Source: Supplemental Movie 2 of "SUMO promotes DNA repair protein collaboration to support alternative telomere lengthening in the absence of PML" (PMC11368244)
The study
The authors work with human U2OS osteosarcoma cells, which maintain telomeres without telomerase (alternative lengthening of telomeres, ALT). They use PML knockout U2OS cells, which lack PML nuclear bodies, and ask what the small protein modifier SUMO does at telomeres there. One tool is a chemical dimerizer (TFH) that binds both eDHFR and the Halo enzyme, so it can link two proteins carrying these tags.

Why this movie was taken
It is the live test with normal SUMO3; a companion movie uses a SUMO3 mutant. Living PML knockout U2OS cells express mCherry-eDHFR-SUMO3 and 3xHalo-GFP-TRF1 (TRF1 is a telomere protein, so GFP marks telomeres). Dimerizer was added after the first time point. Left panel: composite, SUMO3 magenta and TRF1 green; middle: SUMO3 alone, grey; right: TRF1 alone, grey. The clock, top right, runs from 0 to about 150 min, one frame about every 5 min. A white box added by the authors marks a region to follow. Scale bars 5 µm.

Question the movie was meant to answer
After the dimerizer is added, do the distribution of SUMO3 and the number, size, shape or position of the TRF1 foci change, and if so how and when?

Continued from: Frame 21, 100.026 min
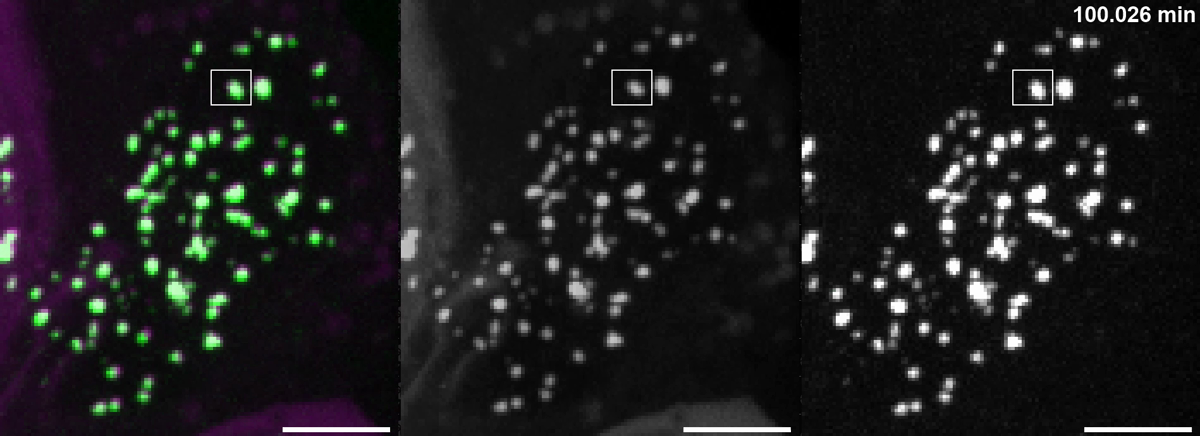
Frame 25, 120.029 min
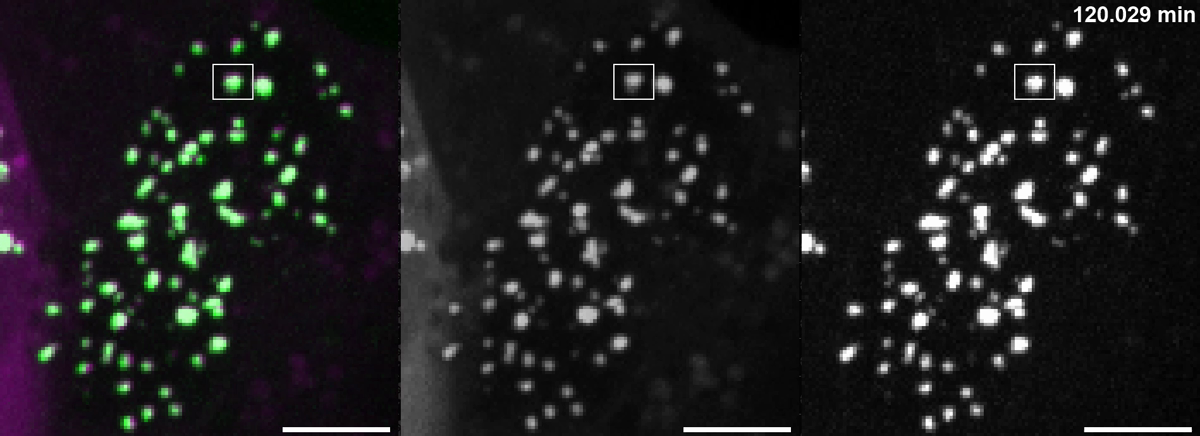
The SUMO3-coated telomeres now keep some of their mergers: the focus formed in the authors' box stays single from 100 to 120 min. It is still oval until about 110 and close to round by 115, so its parts relax into one body over roughly a quarter of an hour, and it carries about the SUMO3 signal its two parts had together. That persistence and slow rounding make overlap in depth less likely and support real coalescence. The large focus beside it remains about 1.4 µm away, so fusion probably also depends on chromatin tethers letting the ends meet; in other U2OS cells tethering does keep telomeres apart, although they coalesce once brought into contact [PMC8988007].

The anchor focus lower in the nucleus, ragged with satellites at 100 min, becomes a smooth, round body by 120. It probably absorbs some satellites, though the focus just above it moves away. Near the centre, small foci of the thin string gather against the bright focus and join it as an elongated body instead of bridging to the clump below. A nearby bar with a thin arm shortens into a thick patch. The lobed clump stays irregular, so rounding is uneven.

SUMO3 still follows these shapes, and many telomeres remain separate.

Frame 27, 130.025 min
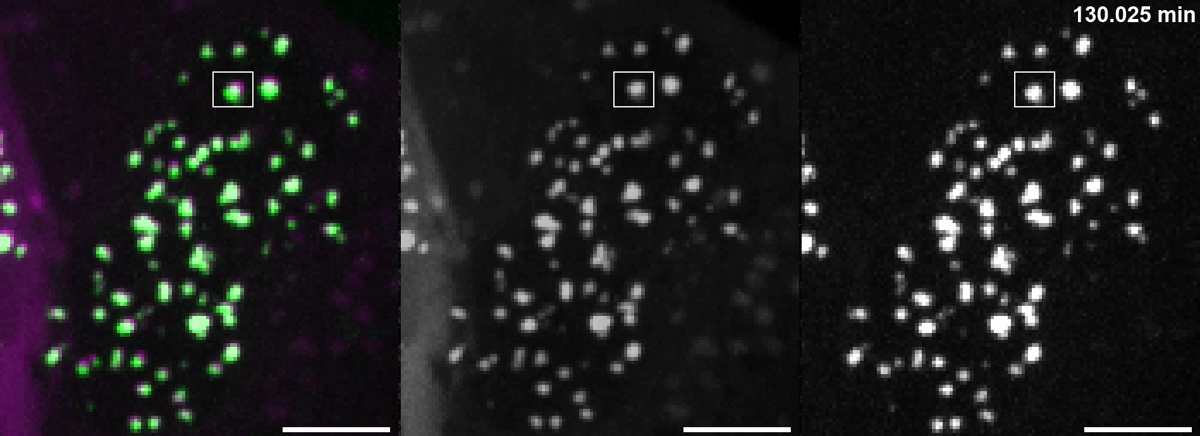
The SUMO3-coated telomeres have settled into two behaviours: compact mergers hold, while elongated groups still trade members. The focus in the authors' box remains single and rounded at 130 min, half an hour after its parts came together, so this merger looks stable. The large focus beside it has moved slightly farther away, so SUMO3 on both is not enough to bring them together.

The anchor focus is still broad and nearly round, with a small bump at its edge, but the two-lobed neighbour beside it has not been absorbed. Toward the centre, a thick bar and the focus below it close their gap by 125 min and form one bent body by 130. Beside them, an elongated body parts into a large and a small focus, and higher up a short chain breaks and then rejoins. Probably compact bodies hold more SUMO contacts per telomere, while chromatin tethers more easily pull the stretched groups apart. The lobed clump stays irregular, and SUMO3 shows no clear further gain.

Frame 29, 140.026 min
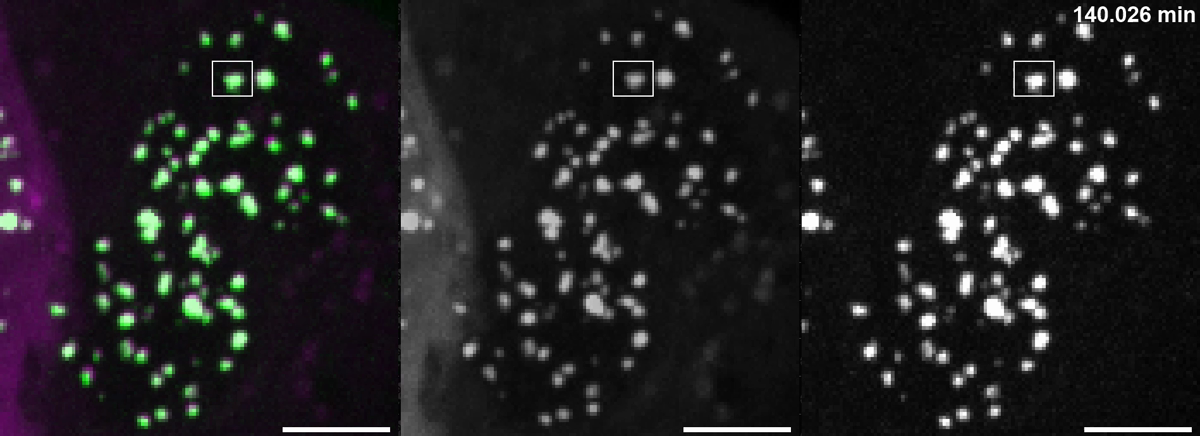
The SUMO3-coated telomeres continue to deepen one merger while even the largest body changes shape. Left of centre, the bent body from 130 min loses the notch between its parts by 135 and remains one continuous, still elongated mass at 140, which suggests real joining that has yet to round up.

The anchor focus, in contrast, stretches by 135 min and keeps a short tail at 140, probably because its small edge satellite is still pulled by its own chromosome. I described it as settled too early: it holds its material, but not a stable sphere. Its two-lobed neighbour shifts around and starts to part without being absorbed, and a close pair nearer the centre moves apart.

The merged focus in the authors' box stays together, although it is oval and slightly lobed at 140 min, so rounding may be incomplete or its viewing angle may have changed. The large focus beside it drifts a little closer but stays separate. SUMO3 shows no clear further gain.

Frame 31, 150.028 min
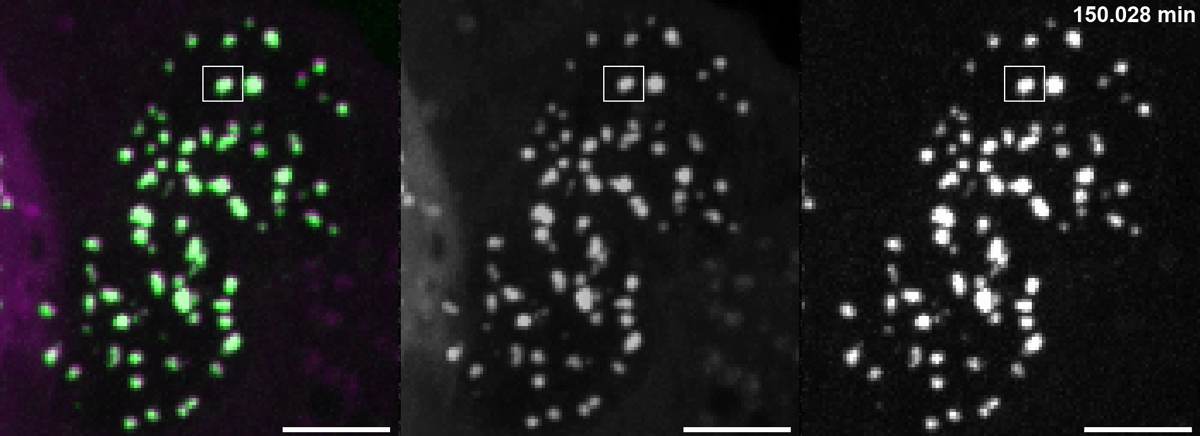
The SUMO3-coated telomeres end the movie still exchanging partners, with some compact mergers held and elongated ones still at risk. On the side of the nucleus nearer the SUMO3-rich neighbour, the mass I called real joining at 140 min notches again by 145 and is nearly two bodies at 150, so that joining was incomplete or partly overlap. Above the centre, two large foci that were separate at 140 draw together until their edges touch. The anchor focus pulls in its tail by 145, then at 150 touches the focus above it while a satellite separates below. Its two-lobed neighbour has parted. The lobed clump tightens into an elongated body with a faint tail toward the anchor, probably still tethered by separate chromosomes.

The merged focus in the authors' box remains one slightly oval unit, about 50 minutes after fusing, and its large neighbour stays 1.4 µm away, unfused.

SUMO3 still follows TRF1. Overall, recruitment came first: it was clear by about 25 min, fastest until about 40, and has crept up since. Selective, mostly reversible clustering followed. Separate TRF1 patches are now about a fifth fewer than at 45–85 min and larger on average, while resolvable foci have fallen little, so much of the change is telomeres touching more than fusing. This movie alone cannot show that SUMO binding drives the clustering; the mutant comparison can test that.

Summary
In this PML-knockout nucleus, TRF1 marks telomeres, and TFH should bridge eDHFR-SUMO3 to Halo-TRF1. At 0 min about a hundred TRF1 foci, some already touching, are scattered without general SUMO3 enrichment. SUMO3 becomes faintly visible at many telomeres by 20 min and maps them clearly by 25. Loading is fastest until about 40 min, when the diffuse SUMO3 in the nucleus has fallen by roughly a third, then continues slowly: the telomeric signal gains about another quarter by 80–90 min and changes little after. Rearrangement follows recruitment. From 30–35 min neighbouring foci gather into pairs, bars and chains. Some round up, but many separate again: the central rod of 60 min parts by 70, and a fork formed at 70 comes apart by 90. In the authors' box, two foci a micrometre apart at 90 min join by 95, become one by 100, round up by about 115 and remain one unit at 150. A large lower focus gathers satellites but keeps changing shape. Probably many weak SUMO contacts hold telomeres together while chromosome tethers pull them apart.

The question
Yes, both change. SUMO3 shifts from faint and diffuse (0–15 min) to telomeric (20–40 min, with slow gain later); this is clear. The change in TRF1 is modest: separate patches fall from about 75–80 (45–85 min) to about 63 (140–150 min) and their mean area grows by about a fifth, while resolvable foci fall only from about 110 to 106. Much of this is therefore touching and grouping, with few lasting fusions; clipped brightness and focus limit the counts. Shapes alternate between round and elongated, and positions change through local contacts and whole-nucleus movement and rotation. The boxed merger (90–100 min, held to 150) is the best evidence for coalescence after loading, and the merged focus carries about the summed SUMO3 of its parts. Why it happens is answered only partly. In the companion movie the SUMO3 mutant also loads onto telomeres, clearly by about 30–40 min, but TRF1 patches do not grow, which fits a need for SUMO binding. That is one nucleus against one, the mutant's TRF1 signal dims and recovers, and there is no untreated control.

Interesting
1. Adjacent telomeres do not always fuse. The large focus beside the boxed one carries SUMO3 and stays 1.3–1.8 µm away from 95 to 150 min without merging. It is itself the apparent product of two foci that joined by 5 min and looked round by 15, before clear SUMO3 loading, so joining does not always need visible SUMO3. In other U2OS cells chromosome tethering keeps telomeres apart, yet telomeres pulled into contact coalesce [PMC8988007]. The observation is fairly sure; tethering as the cause here is a guess. Three-dimensional tracking, with chromatin loosened or stiffened, could test it.

2. Joined groups often stay elongated and later break. This could mean sticky, tethered clusters rather than freely flowing droplets. I am moderately sure, since overlap in depth can mimic joining. Faster volumetric imaging and photobleaching half a cluster would show whether its contents mix.

3. About six SUMO3 dots exist in the nucleus at 0 min, before recruitment and without PML. Three stay beside the same bright telomere foci through 15 min; the others lie away from bright telomeres. They could be SUMO-rich nuclear structures, some linked to a few telomeres, or aggregates of the tagged protein. Their presence is clear, their identity unknown. Staining endogenous SUMO2/3 in untransfected knockout cells, with and without a SUMOylation inhibitor, would help distinguish these.

